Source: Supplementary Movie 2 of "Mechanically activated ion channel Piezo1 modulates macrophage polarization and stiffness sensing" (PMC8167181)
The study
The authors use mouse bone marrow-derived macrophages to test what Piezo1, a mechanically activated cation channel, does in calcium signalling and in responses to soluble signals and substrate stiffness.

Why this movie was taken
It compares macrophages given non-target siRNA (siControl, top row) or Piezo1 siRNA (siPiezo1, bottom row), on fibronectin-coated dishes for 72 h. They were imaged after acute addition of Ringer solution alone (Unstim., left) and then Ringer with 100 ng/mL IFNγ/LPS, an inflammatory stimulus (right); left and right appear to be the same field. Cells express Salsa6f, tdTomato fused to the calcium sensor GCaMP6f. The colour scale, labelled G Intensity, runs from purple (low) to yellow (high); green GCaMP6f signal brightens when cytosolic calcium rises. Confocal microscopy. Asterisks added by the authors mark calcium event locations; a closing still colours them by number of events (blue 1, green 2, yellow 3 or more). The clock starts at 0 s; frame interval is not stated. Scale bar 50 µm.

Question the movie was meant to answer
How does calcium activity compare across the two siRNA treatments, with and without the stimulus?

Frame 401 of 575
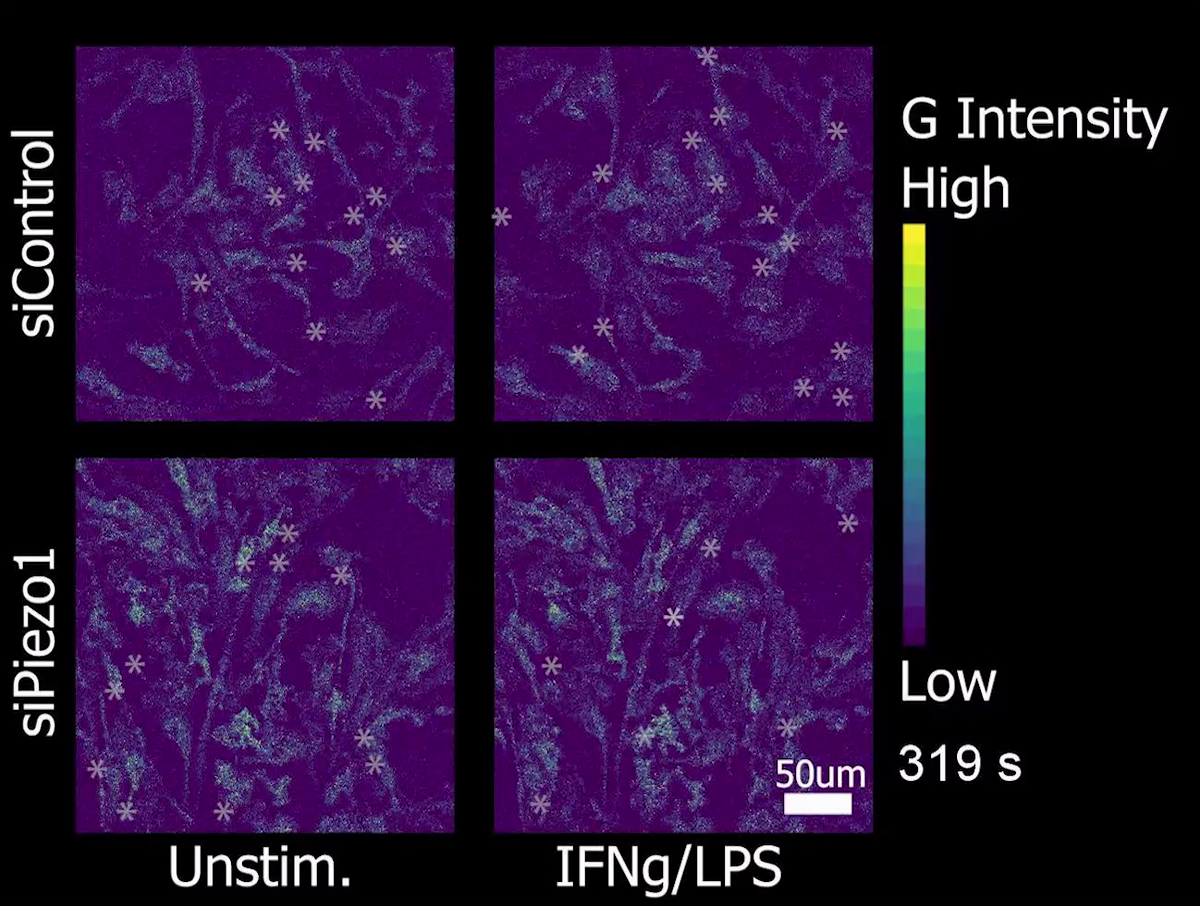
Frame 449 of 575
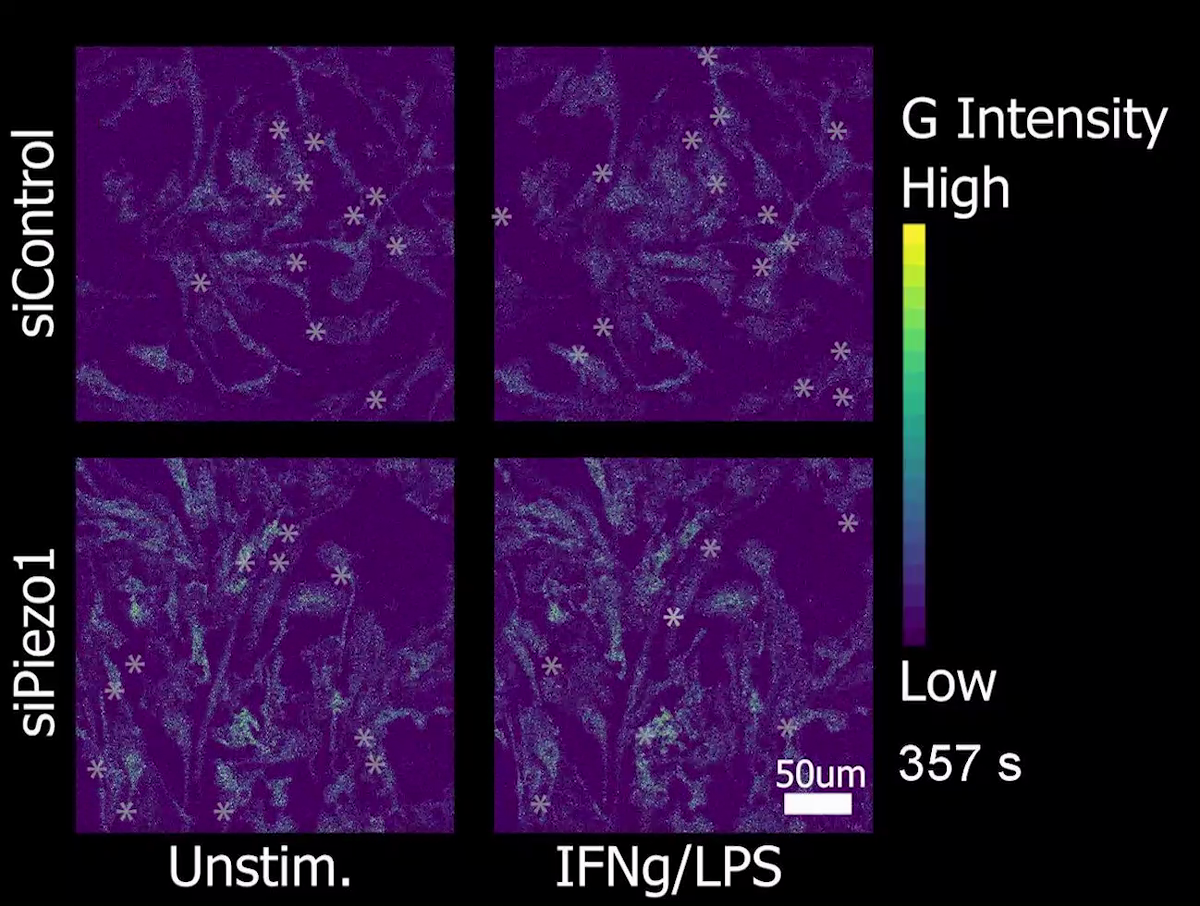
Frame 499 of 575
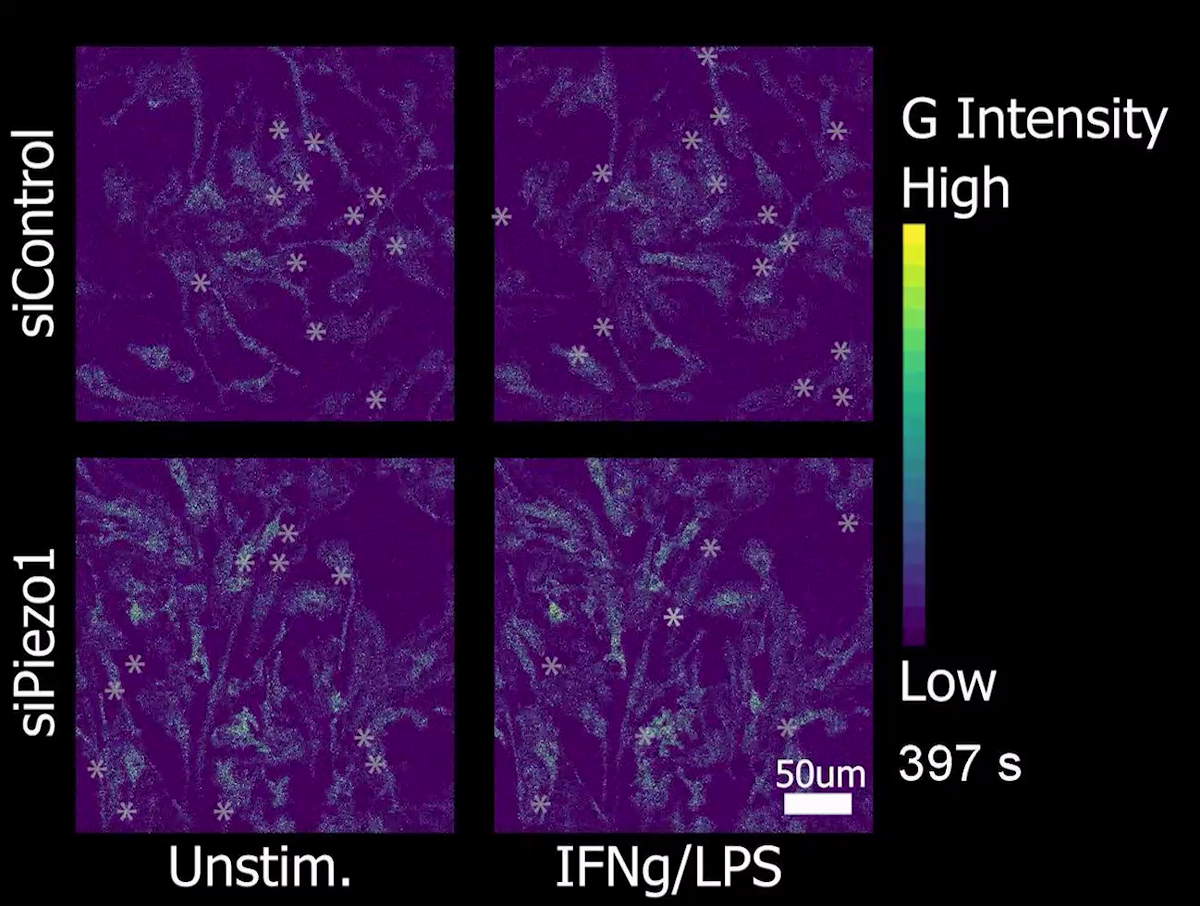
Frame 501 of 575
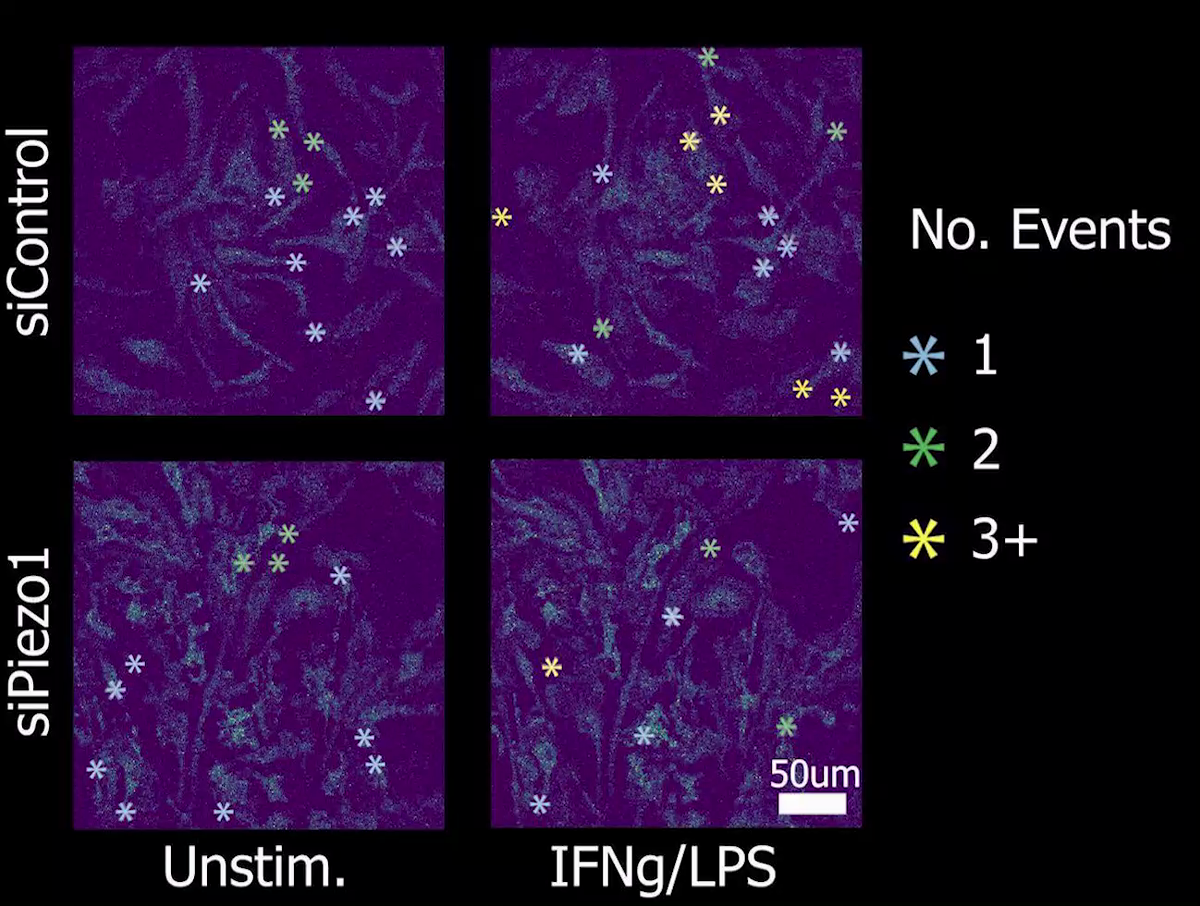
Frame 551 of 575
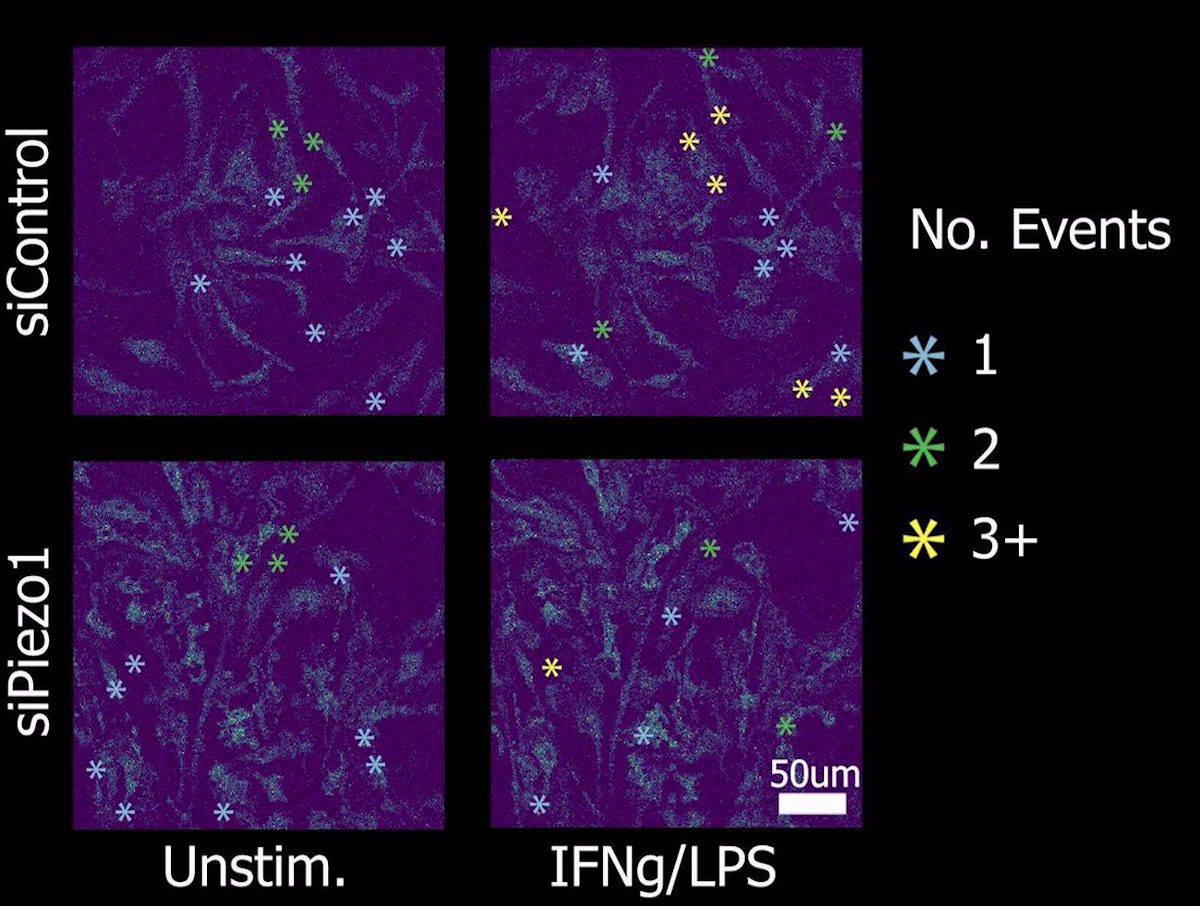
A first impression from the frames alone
Stimulus seems to amplify pre-existing calcium hot spots, and with Piezo1 reduced repeat firing is confined to them. Seen: comparing the two tally fields of each row by eye, the three siControl sites scored twice in Ringer lie in the same upper-middle group as three of the six sites scored 3+ with IFNγ/LPS. One matches almost exactly and the others lie roughly 10 to 25 µm away. A further 3+ site near the lower right also lies close to a Ringer site. In siPiezo1, about four of the seven stimulated sites sit within about 10 µm of a Ringer site, including all three that fire more than once. Two siControl 3+ sites (left edge and lower-right corner) have no close Ringer partner. Inference: places that fire are a lasting property of a cell or patch (adhesion tension, Piezo1 clusters, IP3-receptor groups or filled stores), and IFNγ/LPS may raise the gain of these places. Strong recruitment of silent places may need Piezo1. This goes beyond a field-wide event count.

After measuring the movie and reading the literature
A few calcium firing spots recur after stimulation
In the same macrophages filmed before and after an inflammatory stimulus, a small minority of spots flash with calcium in both recordings more often than chance predicts, but the film does not show that the stimulus specifically strengthens those spots.

The closing still suggests that IFNγ/LPS makes already active places fire more. Two tests this needs cannot be run: a second Ringer-only addition, and a per-cell correlation over several fields. What follows rests on one field per siRNA.

The reading of the still is mostly right. The three siControl sites scored twice in Ringer have 3+ sites at 2, 12 and 22 µm; in siPiezo1 three, not four, of seven stimulated sites lie within 10 µm of a Ringer site. But siControl overlap by asterisks is no better than random placement in cells.

Asterisks are drawn beside events, so I detected transients directly. The inverted movie gave at most one event per panel, and 38 of 44 author sites had a detected event within 20 µm. Four of 24 stimulated siControl sites and three of 11 siPiezo1 sites lie within 5 µm of a Ringer site, against about 0.5 and 0.15 expected; mismatched fields show no excess. All three siControl repeat spots fire again 1 to 3 µm away, with clear transients at the best of them. Movie 4, also paired, shows overlap in its tally, 6 of 14 sites against 0.6 to 1.0 expected.

Several results speak against a strong claim. Two of the three best spots appear to belong to one cell; without it the siControl p is 0.10. Late sites do not recur at early ones above chance within any recording. My detector found no excess in Movie 4, where it was unspecific.

Amplification is not supported. Matched siControl sites go from 10 to 13 events, while other places go from 6 to 22. This looks like recruitment, and agrees with the rise in active cells in Fig. 2h, but the change in share is not significant (p = 0.13), and events were already rising in Ringer, 3 then 13 per half. Confinement without Piezo1 is not supported either: 8 of 11 stimulated siPiezo1 sites are new, and most Ringer sites fall silent.

What is seen is recurrence of a minority of sites. Whether the unit is a cell or a patch, and what causes it, is untested.

The nearest work opened, PMC5702060, shows puff sites that stay immobile for minutes and are shared by two stimuli, in HEK293 cells; PMC6685976 places Piezo1 flickers near traction hot spots. The source paper shows event locations but plots only per-field counts. What remains new is small: a site-level before/after comparison in macrophages, worth repeating per cell on the authors' six paired fields.

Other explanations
1. Chance overlap of crowded sites. For: siControl tally, no split-half recurrence. Against: pixel positions and mismatched fields, jitter, Movie 4 tally under three nulls. About 20%. 
2. Persistently active whole cells rather than patches; a narrower form of the best explanation. For: two spots appear to be opposite poles of one cell; p = 0.10 without it. Against: offsets of 1-4 µm and the jitter test. About 45%; not separable without cell outlines. 
3. Stimulus raises the gain of old sites. For: one spot goes 3 to 6 events with larger amplitude; 2-sites near 3+ sites by count shuffling, p = 0.036-0.058, chosen after seeing the data. Against: 10 to 13 overall (p = 0.68), 11 to 12 in fixed windows, and a neighbouring spot whose events become smaller. About 20%. 
4. Piezo1 loss confines repeat firing to old sites. For: all 3 tally repeat sites are 4-16 µm from Ringer sites. Against: n = 3; 8 of 11 pixel sites are new and 20 of 23 Ringer events were at places that fell silent. About 10%. 
5. Time drift rather than stimulus explains the siControl rise. For: 3 then 13 events in the two halves of Ringer. Against: the paper's six paired fields (Fig. 2h), though these share the fixed order. Open for this field, about 35%. 
6. Overlay, codec or motion artefact. Against: inverted-movie and mismatched-panel controls and sharp transients. About 3%. 
Rivals overlap and do not sum to 100%.

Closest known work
Nearest: PMC5702060 (passages opened). In HEK293 cells two stimuli evoke IP3-receptor puffs at the same sites, immobile for many minutes, and stronger stimulation raises frequency without recruiting sites. Same: places recur across recordings. Different: cell type, scale (TIRF puffs), known channel. 
PMC6685976 (passages opened): Piezo1 flickers concentrate near traction hot spots; TIRF, other cells, no cytokine before/after test in the passages read. 
PMC8192512 (passages opened): LPS-induced calcium influx in BMDMs needs Piezo1; no sites. 
PMC7402678 (abstract only): only a small subset of microglial somata and processes fires spontaneously. 
PMC8302619 (abstract only): puffs occur at a few immobile, actin-tethered clusters. 
Left as new: only a before/after site comparison in macrophages, 4 of 24 and 3 of 11 sites in one field each.

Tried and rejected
Asterisk overlap as the only test: too coarse, asterisks sit beside events. Movie 4 pixel detection: unspecific and no excess. Split-half recurrence within recordings: not above chance, few sites. Share of events at matched sites, before against after: not significant, p = 0.13 siControl, 0.22 siPiezo1. Movie 3: not paired. Not runnable: per-cell correlation over the six fields, a Ringer-then-Ringer control, adhesion or traction maps, G/R ratio. Movies 1 and 5 not opened: their captions describe Yoda1 responses, a different stimulus.

